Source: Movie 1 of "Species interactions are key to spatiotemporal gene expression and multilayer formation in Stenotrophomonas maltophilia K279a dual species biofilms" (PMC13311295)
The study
The authors grow biofilms of Stenotrophomonas maltophilia alone or with Pseudomonas aeruginosa or Staphylococcus aureus, film them in 3D by lattice light-sheet microscopy, and ask how biofilm structure and gene expression change over time and height.

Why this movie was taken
It is the single-species baseline, used to validate the imaging before species are mixed. Three separate biofilms, one species each, grow without flow or medium replacement in chambered slides in 10% LB at 37°C. Left column: S. maltophilia K279a, chromosomal tdTomato (red). Middle: P. aeruginosa PAO1, chromosomal sfGFP (green). Right: S. aureus SH1000, sfGFP from a plasmid (green). The fluorophores are made constitutively and mark the cells; they are not reporters of a regulated gene. Rows: tilted 3D projection (top), top view (middle), side view (bottom). The text gives one volume every 30 min for 24 h; the printed clock runs from 0.0 h to 24.0 h. Scale bar 40 µm in the top views.

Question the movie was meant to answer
How do the amount, coverage, thickness and arrangement of cells change over 24 h in each species grown alone, and do the three species differ?

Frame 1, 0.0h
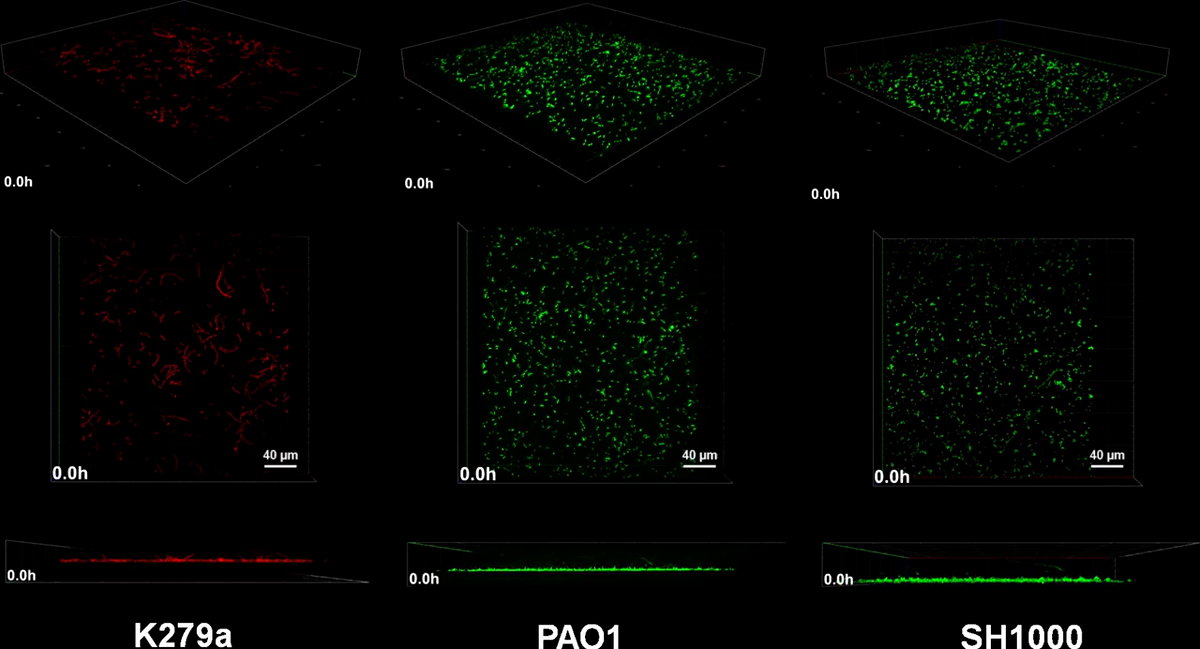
Each chamber holds one species at the start of biofilm formation. Bacteria that have settled on the glass can divide in place, bind one another and secrete a matrix of polysaccharide, protein and extracellular DNA. In other studies, P. aeruginosa also rearranges its biofilm using flagella and type IV pili, whereas S. aureus has neither and builds clusters of cocci mainly by division and adhesion. With no flow or fresh medium, dilute LB supplies a finite stock of nutrients and oxygen, so growth should eventually slow, and shed cells can resettle. The movie asks how each species fills area and height over 24 h. Constitutive tdTomato or sfGFP marks the cells but not the matrix, and brightness cannot be compared directly between strains.

At 0.0 h all three populations are attached but have not built a biofilm: the side views show a thin basal layer, with bare surface between cells from above. S. maltophilia is sparsest and lies in curved threads, many 10–30 µm long, far longer than a typical single rod, so these are probably filamentous cells or end-to-end chains. P. aeruginosa is scattered densely and evenly as short single cells or small groups. S. aureus forms compact dots and small clumps, probably cocci that have not separated after division.

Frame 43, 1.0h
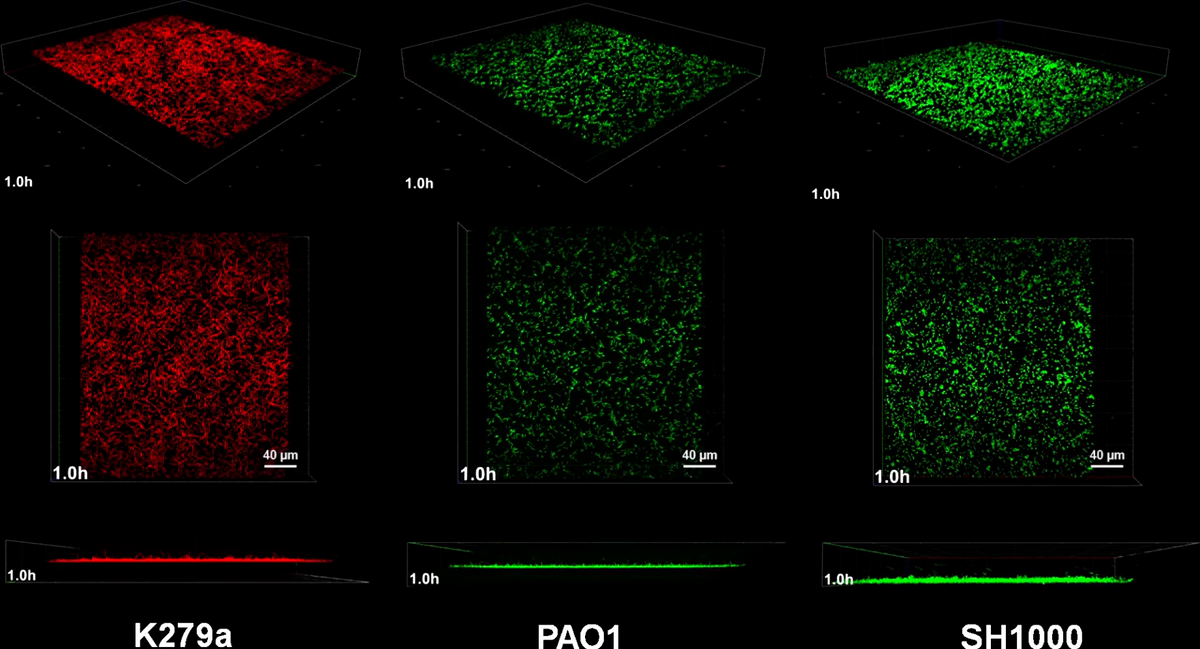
S. maltophilia colonises the glass far faster than the other two species, going from scattered threads to a dense mesh within an hour while its side profile stays thin. Division alone probably cannot explain this: coverage rises several-fold in the first half hour, and long threads appear on previously bare glass, away from existing cells. Settling and attachment of cells or chains from the medium probably dominate, with growth adding to them. Existing threads also brighten, so part of the gain is dim cells becoming visible. One large hooked thread stays in place as neighbours fill in around it, so at least some early settlers are firmly held.

P. aeruginosa is also growing, less conspicuously: its cover roughly doubles in the hour. Compact single cells give way to longer rods and small groups at many more sites, as expected if settled cells are elongating and dividing, perhaps joined by new arrivals. S. aureus gains more and larger clumps and a slightly thicker basal layer, consistent with cocci dividing without separating. Faint streaks above its layer are probably drifting cells or clumps, so settling from the medium is likely too; brighter sfGFP per cell could also contribute.

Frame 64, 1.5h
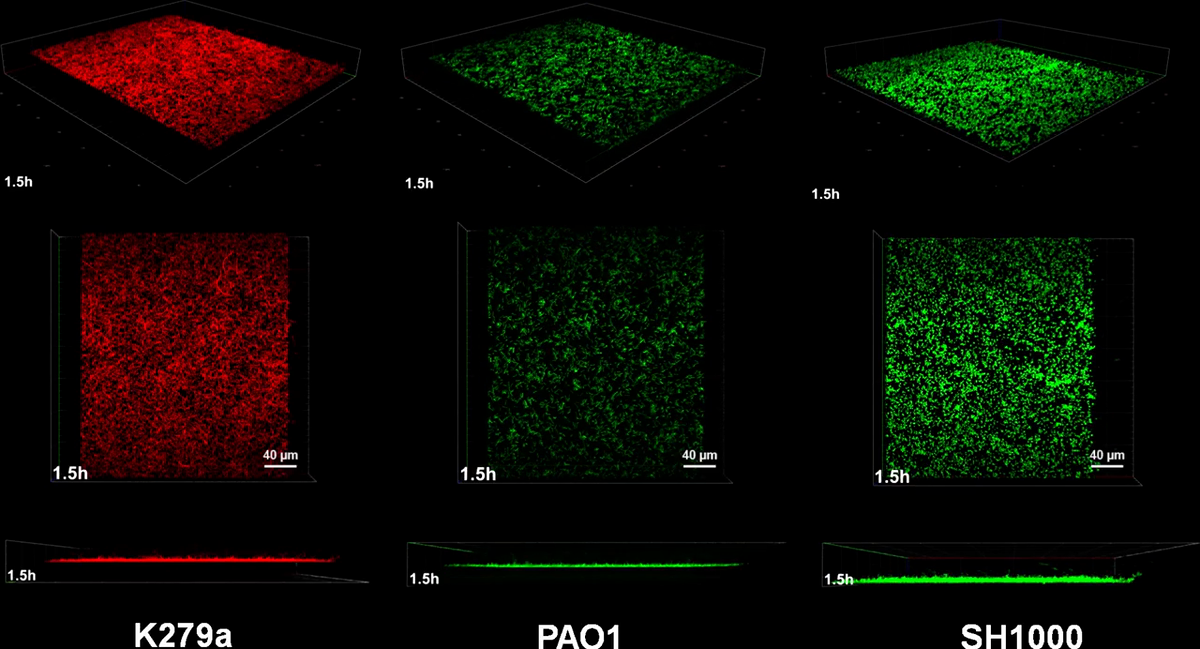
S. aureus changes most in this half hour, colonising much of the glass that was bare between its clumps and roughly doubling its cover. Many new small dots appear in those spaces, and since cocci cannot swim or crawl, they probably sank from the medium and stuck; faint streaks still drift above the layer, although dim cells accumulating sfGFP would also look like new arrivals. Division in place probably adds to this: a dense cluster visible at 1.0 h is still there and has become larger and more continuous, while the bare patch beside it stays largely open. Its basal layer looks more continuous, with little gain in height.

S. maltophilia fills most of the remaining gaps in its mesh, leaving a finer, more even carpet that is still thin from the side. Its spread is slowing, probably because little free surface remains.

P. aeruginosa keeps spreading without gaining height. Its rods lengthen and link into short branching groups that take up more of the glass, while each cell becomes dimmer. Cells dividing faster than they make sfGFP would do both, so the dimming probably reflects growth rather than loss. There is no sign yet of microcolonies.

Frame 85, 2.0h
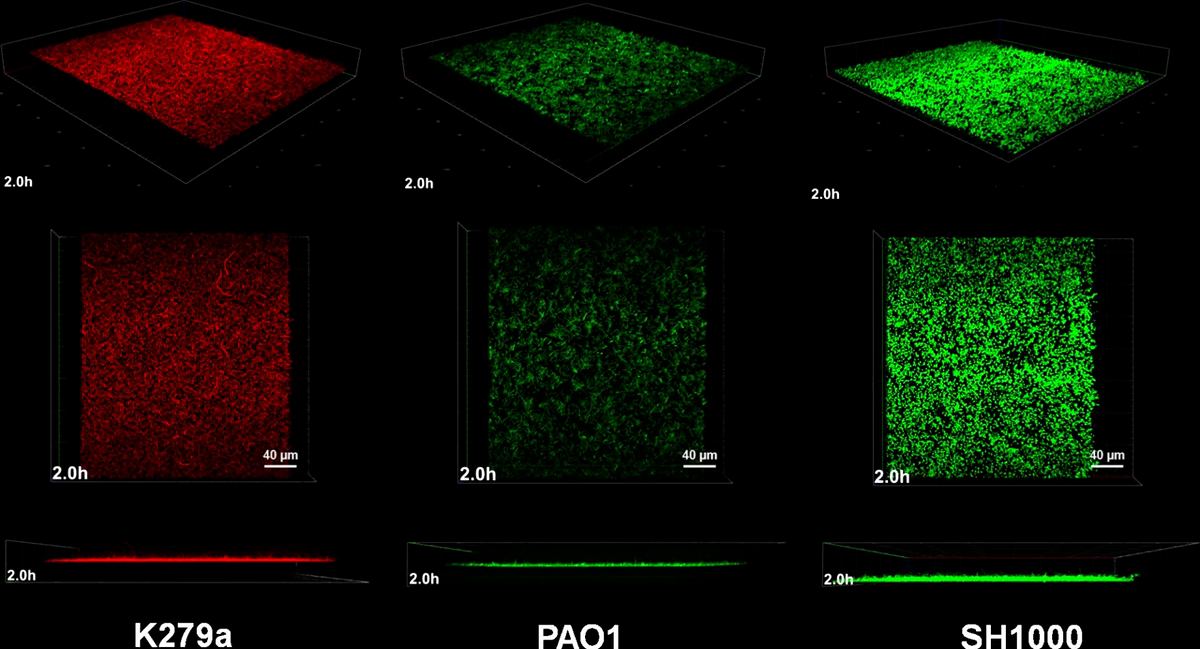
S. aureus is still the fastest to gain ground: its cocci now occupy much of the glass between clumps, and many separate dots have joined into short, branching groups. Growth in place probably contributes more now, since the cluster seen earlier persists while its neighbours expand to meet it, and the bare patch beside it shrinks but stays partly open. Continued settling and brighter sfGFP per cell could add to the gain. The layer spreads much more than it rises.

S. maltophilia keeps its near-complete, thin carpet, but its texture is finer and its tdTomato dimmer. Cells may be shortening as they divide and diluting their tdTomato, though bleaching would also dim them. The hooked thread present since 0.0 h now stands out again as the carpet fades. Its lower hook has not moved, while an upper arm, visible since 1.0 h, extends beyond it, for a total of roughly 60–70 µm. It is probably a filament or chain anchored at one end; it may have lengthened, or its free arm may have been out of view at first.

P. aeruginosa continues to spread into a loose mesh of dim, touching rods covering about half the glass, with darker gaps between groups. This fits dividing cells spreading sideways while diluting their sfGFP, and the layer stays low.

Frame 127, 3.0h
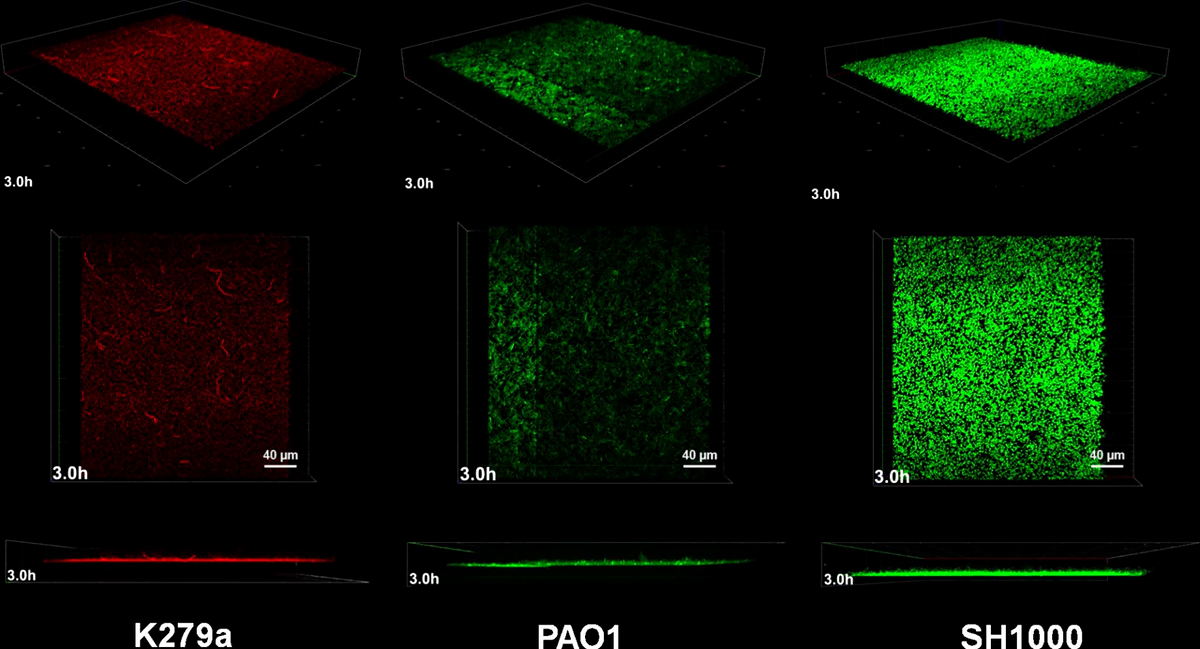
S. aureus closes most of the remaining gaps and reaches a near-continuous layer of cocci about an hour and a half after S. maltophilia did, with the bigger gain in the second half hour. Division into leftover space, plus settling, probably explains this; the layer gains little height, so the population is still spreading more than stacking.

S. maltophilia's carpet keeps dimming while more curved threads stand out, some rising slightly above it from the side. The long hooked thread keeps its lower end fixed while its upper arm bends differently each time, so it is anchored along the hook with the rest free. It dims much less than the carpet, which argues against uniform bleaching alone and fits dividing carpet cells diluting tdTomato while filaments retain it. The carpet's fine pattern also changes almost completely between half-hour views, so its cells are still dividing, moving or exchanging with the medium; some loss is possible.

P. aeruginosa has joined its groups into a near-continuous mesh by 2.5 h, its cells dim but covering more than half the glass, so it too has spread across the surface without stacking. At 3.0 h a few low tufts stand above it, perhaps early aggregates. The brighter strip with a straight edge coincides with a height step in the scan, so that strip and the dimness beside it are imaging effects rather than local growth or loss.

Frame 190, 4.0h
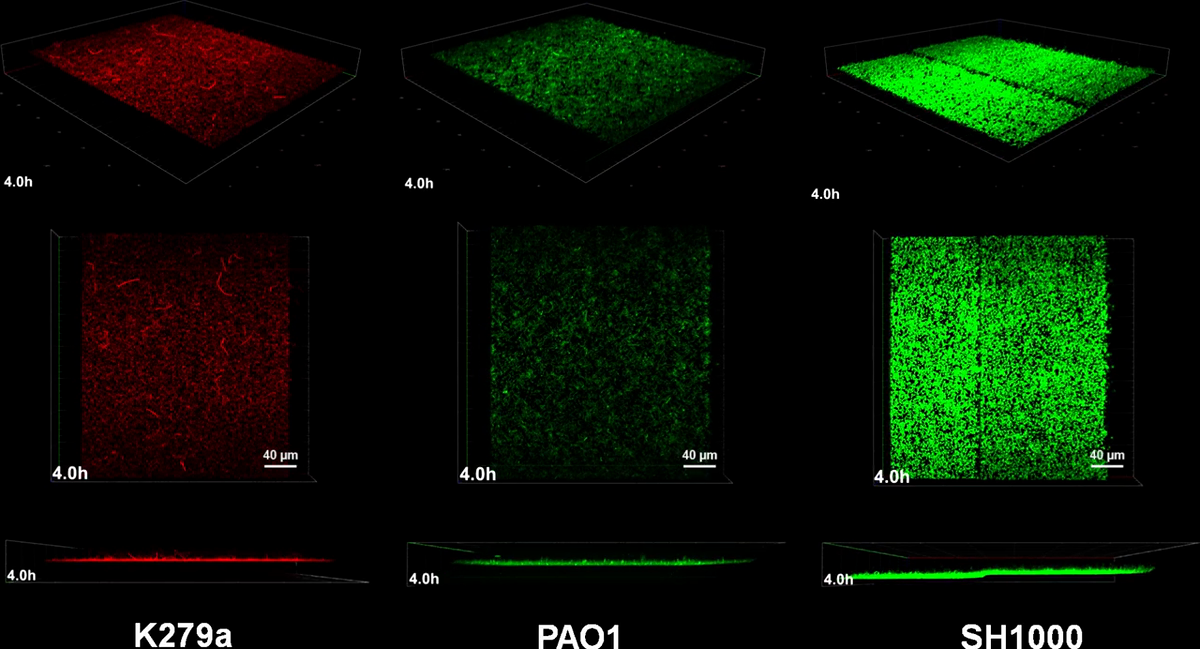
S. aureus has little free glass left, so its spread slows: the cocci form a near-continuous layer through 3.5 h, with only small gaps between groups and little clear gain in height. Division probably continues, but daughters must now squeeze into those gaps or stack. The straight furrow at 4.0 h is probably not a tear, because the whole layer steps in height there, as a focus or stage shift during the scan would produce.

S. maltophilia's carpet stops dimming and becomes slightly brighter and grainier, so dilution of tdTomato no longer outpaces its production, or cells are accumulating. More short threads project above the carpet from the side, probably filaments or chains with free ends. The long thread's lower hook stays put while its upper arm bends differently again, supporting partial anchorage.

P. aeruginosa keeps its low, near-continuous mesh of dim cells, with little further gain in cover. Many of the same cells and groups can now be recognised from one half-hour view to the next, which was not so in the first hour, so the cells are becoming more firmly placed. A tuft seen at 3.0 h still stands at 4.0 h but has not grown into a mound, so any early aggregate is anchored rather than expanding.

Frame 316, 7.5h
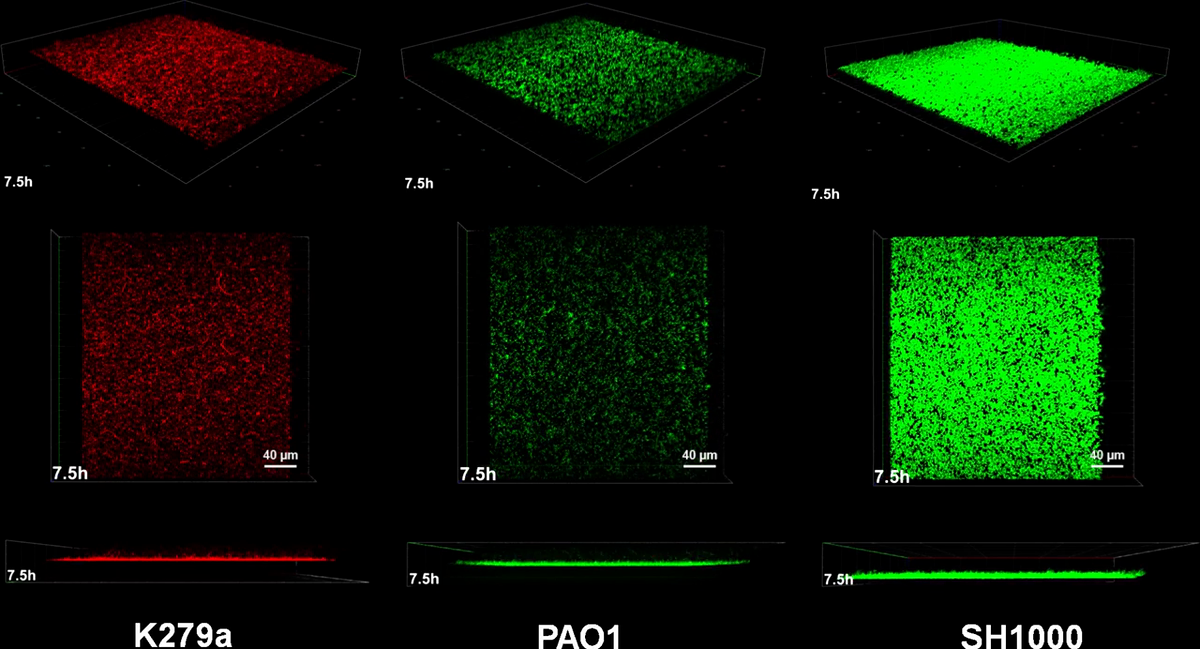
S. aureus passes from colonising glass to packing and then fixing its layer. Between 4.0 and 6.0 h the cocci thicken into broader, joined groups and rearrange less and less; after about 6.0 h almost every group and gap keeps its place from one view to the next. Division probably slows as space and perhaps nutrients become limiting, and matrix or crowding probably holds the cells, but many small gaps persist and the layer gains little height. The furrow and height step are gone by 4.5 h, confirming that the layer had not torn.

S. maltophilia's carpet brightens and coarsens until about 5.0 h and then holds its brightness, consistent with cell accumulation or tdTomato build-up stalling. Its pattern becomes more persistent between views, so its cells also shift less. Individual projecting threads are most prominent around 5.5–7.0 h, and a very sparse haze shows above the carpet by 7.0 h. The anchored thread keeps its lower hook at the same site through 7.5 h, so it has not detached.

P. aeruginosa remains a thin, near-continuous mesh without mounds, its cells looking more like compact dots than rods, perhaps because they are shorter or stand more upright. Its brightness jumps at 5.0, 6.0 and 7.5 h coincide with shifts of the layer's height in the scan, so they give no evidence of growth or loss.

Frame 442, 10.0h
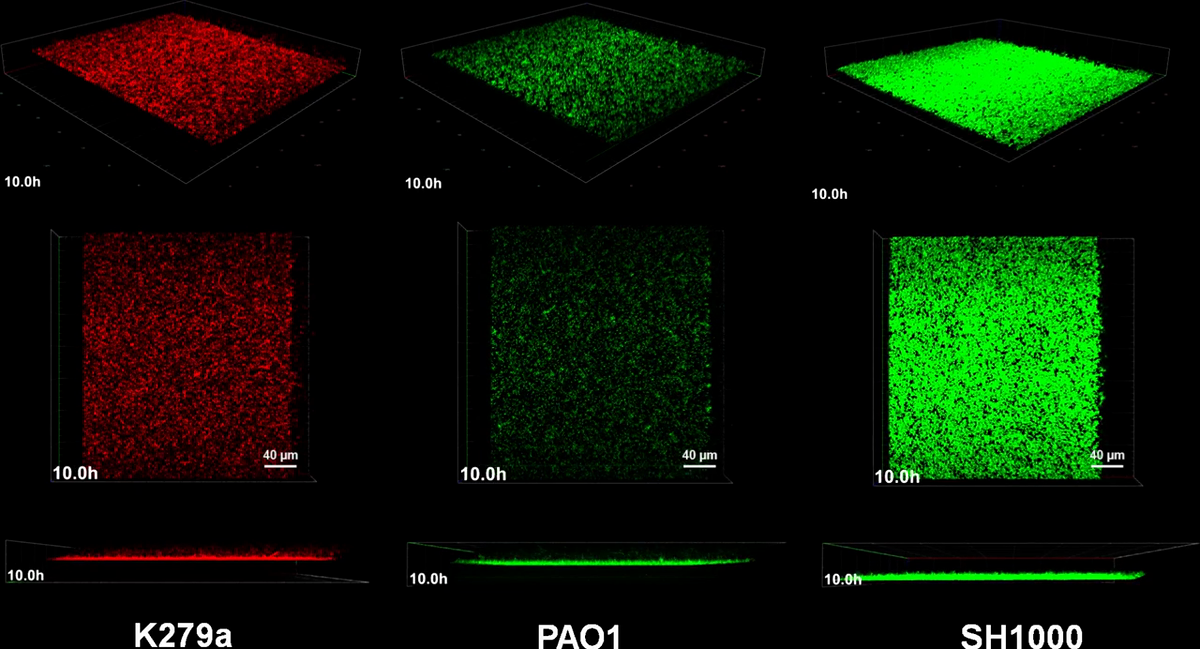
S. maltophilia is now the most active population, starting to build upward after hours as a thin carpet. Its cells become brighter and more densely packed, most clearly from about 8.5 h, and the sparse haze above the basal layer thickens until, by 10.0 h, a loose cloud of cells lies over the whole carpet in the side view. Brighter tdTomato alone could explain the carpet's gain, and could reveal dim cells above it, but the deeper profile suggests that cells are also accumulating there, through daughters stacking, settling from the medium, or both. The long thread is clear at 8.0 h and still faintly visible at its old site by 10.0 h, so masking by the carpet probably explains much of its fading, rather than complete detachment.

S. aureus is almost frozen in place: the same groups and gaps can be followed through the interval, and the layer gains no height. This argues against brisk division balanced by loss, which would reshuffle the pattern. Many of the gaps have nevertheless become shallower by 10.0 h, so a little growth into them probably continues.

P. aeruginosa keeps its thin mesh. Its brightening at 9.0 h and later dimming match a shift and drift of the layer's height in the scan, so they do not report growth and loss. A faint haze of cells is now building above the base, independent of those swings, but no mounds form.

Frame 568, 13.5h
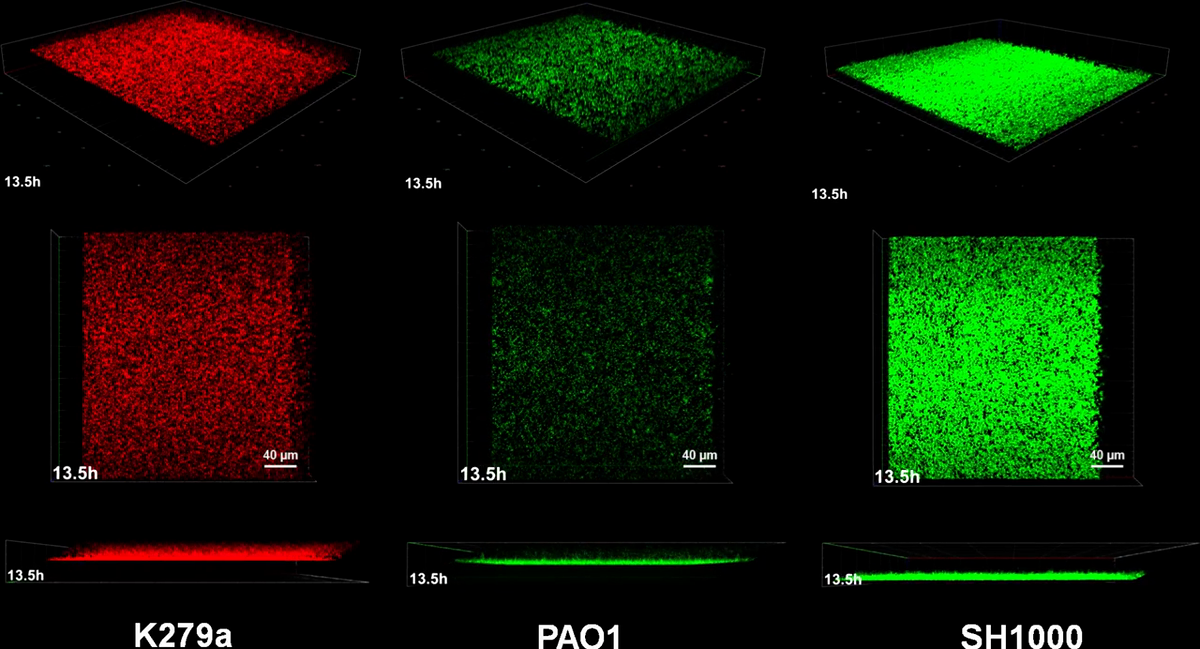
S. maltophilia turns its thin carpet into a multilayered biofilm, confirming the upward growth suggested at 10.0 h. Cells fill the sparse haze above the base quickly until about 12.0 h, then more slowly, leaving a thick, dense band in the side view. Brighter tdTomato alone would intensify the carpet without filling the space above it so fully, so cells are probably accumulating there as daughters stack and swimming or drifting cells are captured. The layer stays flat, without mounds, which suggests recruitment across the whole surface rather than growth from a few founders. S. maltophilia is an obligate aerobe (PMC6940306), so upper cells may be better supplied, but the movie does not test this. The haze nearly reaches the top of the displayed volume, so full height may be underestimated.

S. aureus stays thin and keeps its arrangement, but its gaps become smaller and shallower, so cocci are probably still dividing slowly into them. The small overall dimming at 12.5 h is abrupt and opens no gaps, so it is probably an imaging change.

P. aeruginosa thickens its haze of cells above the base a little further. The brightening of its base at 11.5 h again comes with a shift of layer height in the scan and fades as the height drifts back, so it is not a burst of growth.

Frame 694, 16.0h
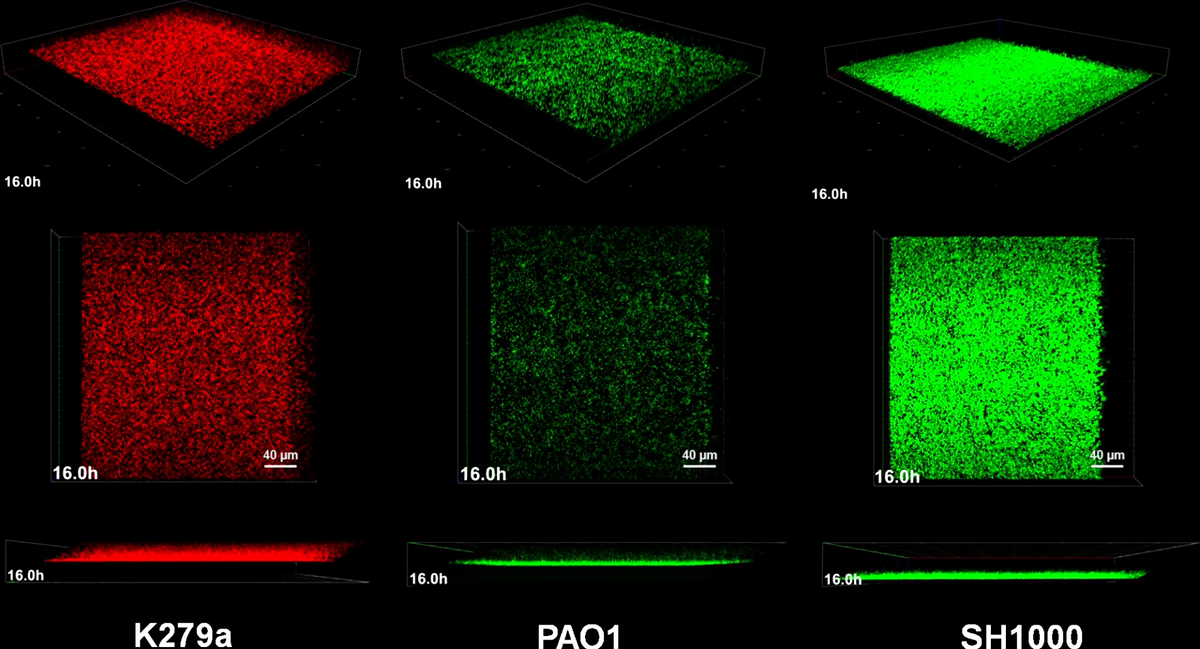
S. maltophilia keeps building its multilayer, but slowly: the haze over its thick, flat band becomes denser and the surface slightly brighter, with no mounds. Division and capture of new cells probably still exceed loss by a small margin as nutrients and oxygen run down, although more tdTomato per cell would look similar. Many features of the surface now persist for hours, so much of the band is probably held in place. Any further rise near the top of the displayed volume could be missed.

P. aeruginosa brightens abruptly at 14.5 h and then dims through 16.0 h. The jump coincides with a shift of its layer's height in the scan, and most cells and groups keep their places across these views, so it probably reflects focus rather than division or gathering. One small cluster at the edge of the field persists throughout, so some cells are firmly held. The haze above its base continues to thicken slightly, yet no mounds form.

S. aureus keeps its thin profile and most of its arrangement, while its gaps close further. Of the gaps seen at 8.0 h, most have become faint or filled by 16.0 h, which fits slow division into leftover space rather than shedding, though softer focus could exaggerate it.

